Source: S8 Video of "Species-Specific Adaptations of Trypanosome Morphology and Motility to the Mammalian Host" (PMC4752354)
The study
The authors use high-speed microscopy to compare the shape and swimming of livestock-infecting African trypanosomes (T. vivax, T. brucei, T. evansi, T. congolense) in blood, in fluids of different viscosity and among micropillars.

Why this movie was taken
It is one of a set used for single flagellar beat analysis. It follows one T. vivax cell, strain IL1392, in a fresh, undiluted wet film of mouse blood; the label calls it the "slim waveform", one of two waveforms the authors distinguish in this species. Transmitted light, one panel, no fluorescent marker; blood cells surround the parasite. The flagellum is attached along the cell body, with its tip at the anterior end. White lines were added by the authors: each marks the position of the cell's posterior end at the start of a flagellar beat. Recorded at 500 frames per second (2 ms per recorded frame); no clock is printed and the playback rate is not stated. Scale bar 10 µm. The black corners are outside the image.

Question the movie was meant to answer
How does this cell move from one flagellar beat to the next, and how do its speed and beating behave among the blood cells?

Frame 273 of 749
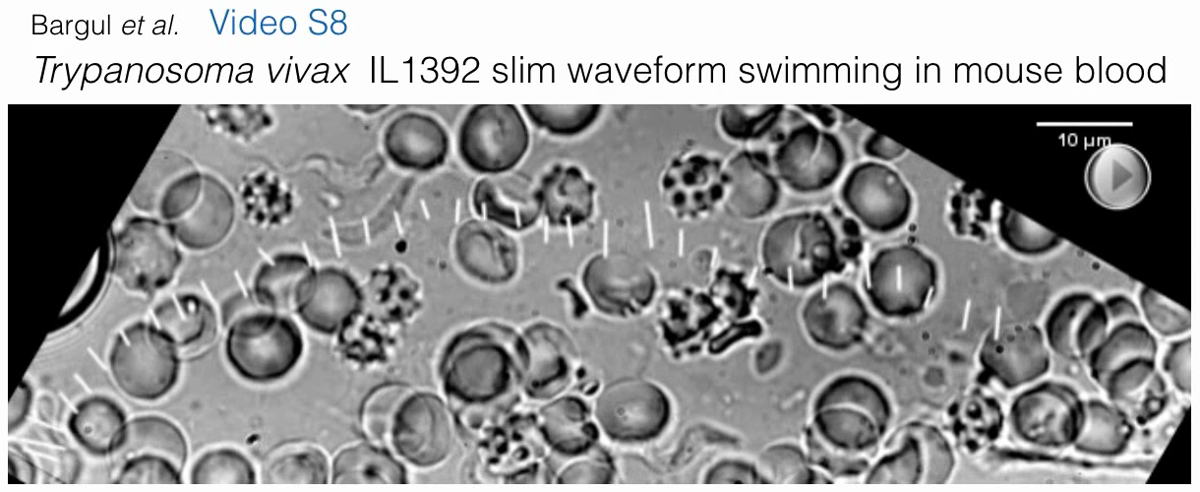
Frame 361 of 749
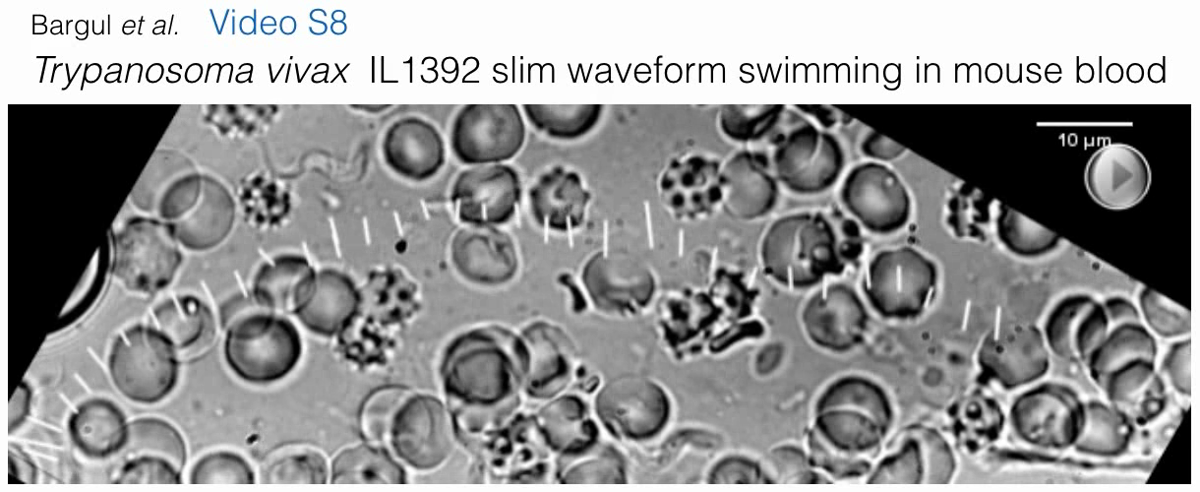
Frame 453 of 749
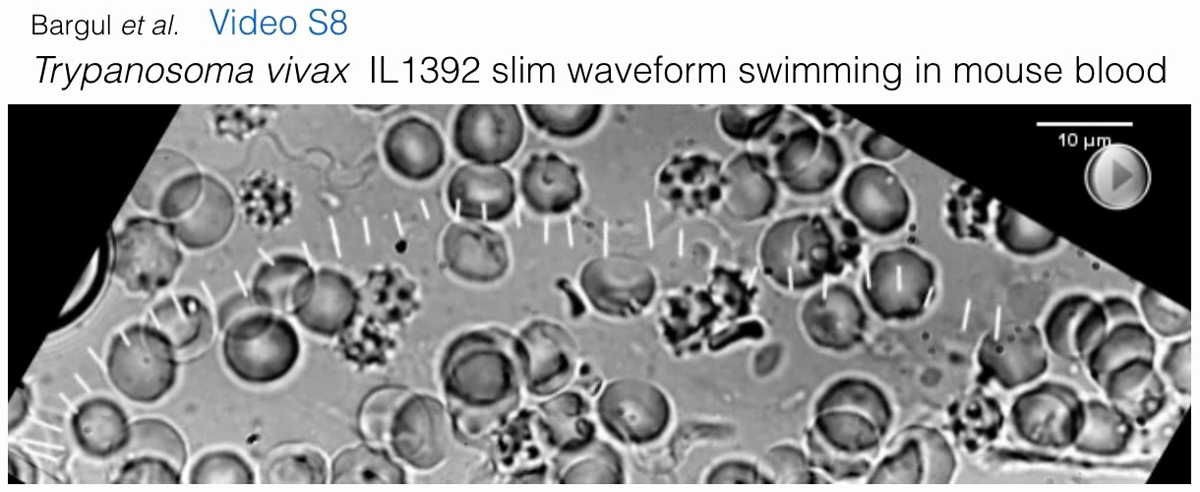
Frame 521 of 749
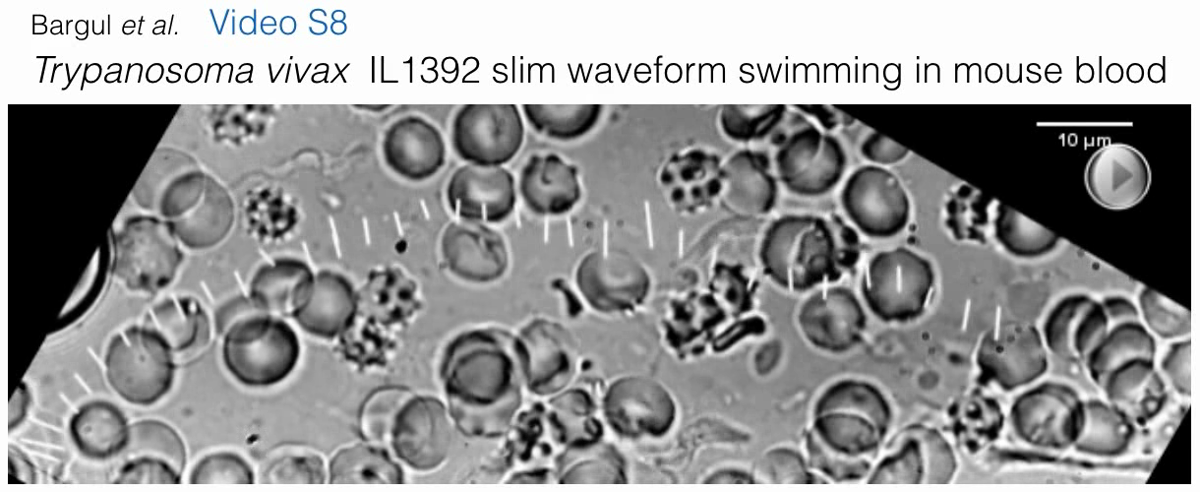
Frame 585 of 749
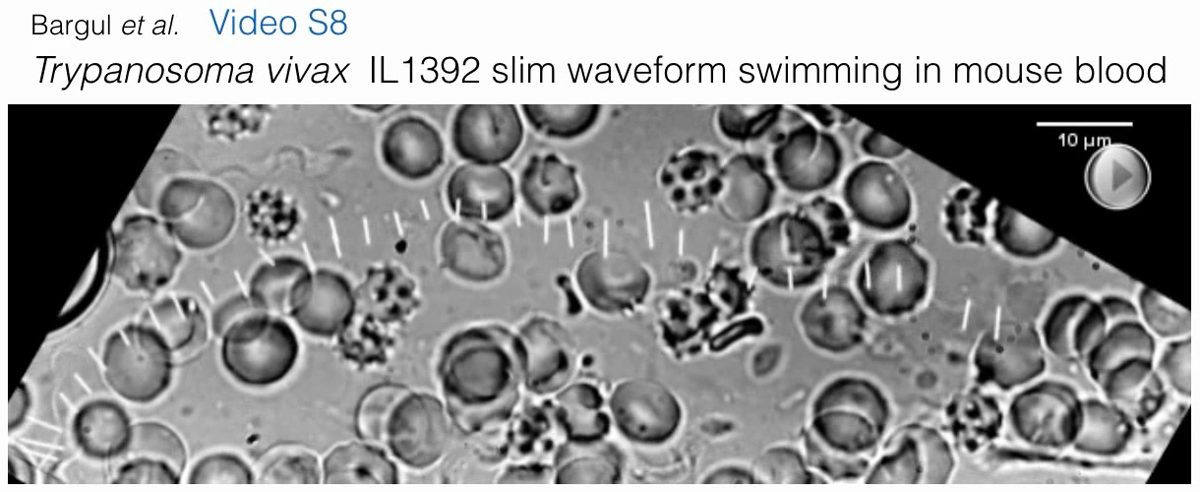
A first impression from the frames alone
Host cells end up behind their starting places as the parasite passes, in steps timed to its passage. Seen: the crenated cell moves roughly 2 µm backward mainly between frames 544 and 628, while the parasite crosses it, and does not return. The oval cell beside the earlier passage also ends about 2–3 µm back although it lies beside the path. Small dark specks next to these cells keep their place, so the stage did not move. Established: without inertia, thrust on the swimmer must be balanced by backward force on the surroundings. Inference: the parasite gains grip by pushing red cells backward, by contact or through the plasma. Elastic recoil and slow flow remain rivals.

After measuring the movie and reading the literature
One passing parasite leaves red cells shifted backward
In one film of one fast blood parasite, all 10 free blood cells tracked within 6 micrometres of its path were shifted backward by 0.6 to 3.3 micrometres as it passed, and the 8 whose passage ended in the film did not spring back, but the films of three other parasite types did not clearly show this.

A trypanosome swims by sending waves from flagellar tip to base; the surroundings are pushed back and the cell goes forward. Are blood cells beside this T. vivax left behind their starting places?

What cannot be shown comes first. There are no tracers in the plasma, no forces and no speed comparison, so whether cells are moved by touch or by flow, and whether pushing them helps the parasite, is untested. And no independent parasite in the four other films I opened clearly repeats it.

In this film the shift is real. With the white lines masked, the crenated cell went from 0.7 to 2.3 µm back between frames 544 and 628 and settled at 2.4. The oval cell ended 2.6 µm back, the pair 3.5 and 2.2. Templates from the end agree, it is plain by eye, and stuck specks did not move.

All 10 free cells within 6 µm of the path moved back during passage, by 0.6 to 3.3 µm. Of 15 mobile objects farther off, 4 moved back, 3 forward and 8 hardly at all. Other distance cuts give 9 of 9 (4 µm) and 13 of 16 (8 µm). In 9 of 9 cells whose path runs along the image, the passage shift exceeds anything in equal windows outside it; a tenth, on a sloping path, fails this x-only test. Of 8 cells whose passage ended in the film, none came back by over 0.1 µm. The cells rock at the beat period with a backward bias rather than taking clean steps.

Against a pure contact reading, several cells drifted back 0.2-0.7 µm before arrival, and two free bodies 7-8 µm off the path crept back without visible contact. Flow probably contributes.

In S17, the same parasite, one cell was carried back 30 px and another mainly sideways. In sheep blood (S16), 6 of 13 cells ended back by more than 2 px, 2 forward and 5 unchanged, most motion being sideways. In S10, neither of two contacted cells went back. In dense T. evansi blood (S12), cells mostly recover, and S9 is mixed, with more forward than backward. So the effect may need a fast swimmer and loose cells; that is inference.

The source paper plots only the parasite. Earlier work states that trypanosomes readily displace red cells. What is left is sign, size and lack of return, in one parasite: expected mechanics, now measured. Beads in the blood and beat-reversing swimmers would test it.

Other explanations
1. Plasma backflow from the swimmer without contact. For: bodies 7-8 µm off the path creep back. Against: largest shifts are in cells it visibly crosses. Not separable in a 2D projection; about 30% as main cause.
2. Bulk drift unrelated to the parasite. For: 0.2-0.7 µm before arrival. Against: 9 of 9 passage shifts exceed any equal off-passage window; 3 of 15 far objects go forward. About 5% as sole cause.
3. Cells settling into a better-packed place when shaken. For: the pair and crenated cell end touching neighbours. Against: same direction in 10 of 10. About 10%.
4. Elastic recoil / transient shove. Against in S8: 0 of 8 return by over 0.1 µm after passage. For in dense T. evansi film S12, where cells mostly recover. Under 5% in S8.
5. Stage motion: fixed specks at 0 px, under 1%.
6. Tracker caught on marks or parasite: marks masked, shift persists, reverse match agrees, seen by eye, under 2%.

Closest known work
Nearest: PMC3499580 (opened, passages read), T. brucei: red cells 'can be readily displaced by trypanosomes'; minimum force 5 pN by bead displacement; faster among particles. Same: trypanosomes move red cells. Left as new: backward sign, size, lack of return and decay with distance, for one T. vivax.
PMC6187515 (opened, passages read): wave pushes liquid one way and the cell the other; blood cells as 'bumpers'. No red-cell displacement in what was read.
PMC4752354 (source, opened): resistive force used; host cells not measured.
PMC6759355 (opened, passages read): T. carassii pushed by red cells in fish; the reverse effect.
PMC4180810 (abstract opening only): trypanosome force by optical trap.
PMC4992151 (abstract opening only): Chlamydomonas entrains microparticles.

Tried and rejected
Stage drift, marks or parasite capturing the tracker and background drift were rejected as main causes. The 6 µm cut was chosen after seeing the data; other cuts are reported. Passage windows were hand-read from the kymograph. S9 and S12 tracks with NCC 0.24-0.48 or jumps were not used as support. S17 cell at 455,545 jumped and was read by eye. S16 cells 300,135 and 330,195 met the search limit; 325,80 jumped; its 5 µm bar gives oddly small cells, so pixels are used, and the parasite still touched the last cells at the end. S10 contacted cells have NCC 0.32-0.34 and its speck track is invalid. Two larger forward/backward far shifts (W, Z) lie near other parasites. The halt could not be dated to a frame, so no link to backward slip is claimed.

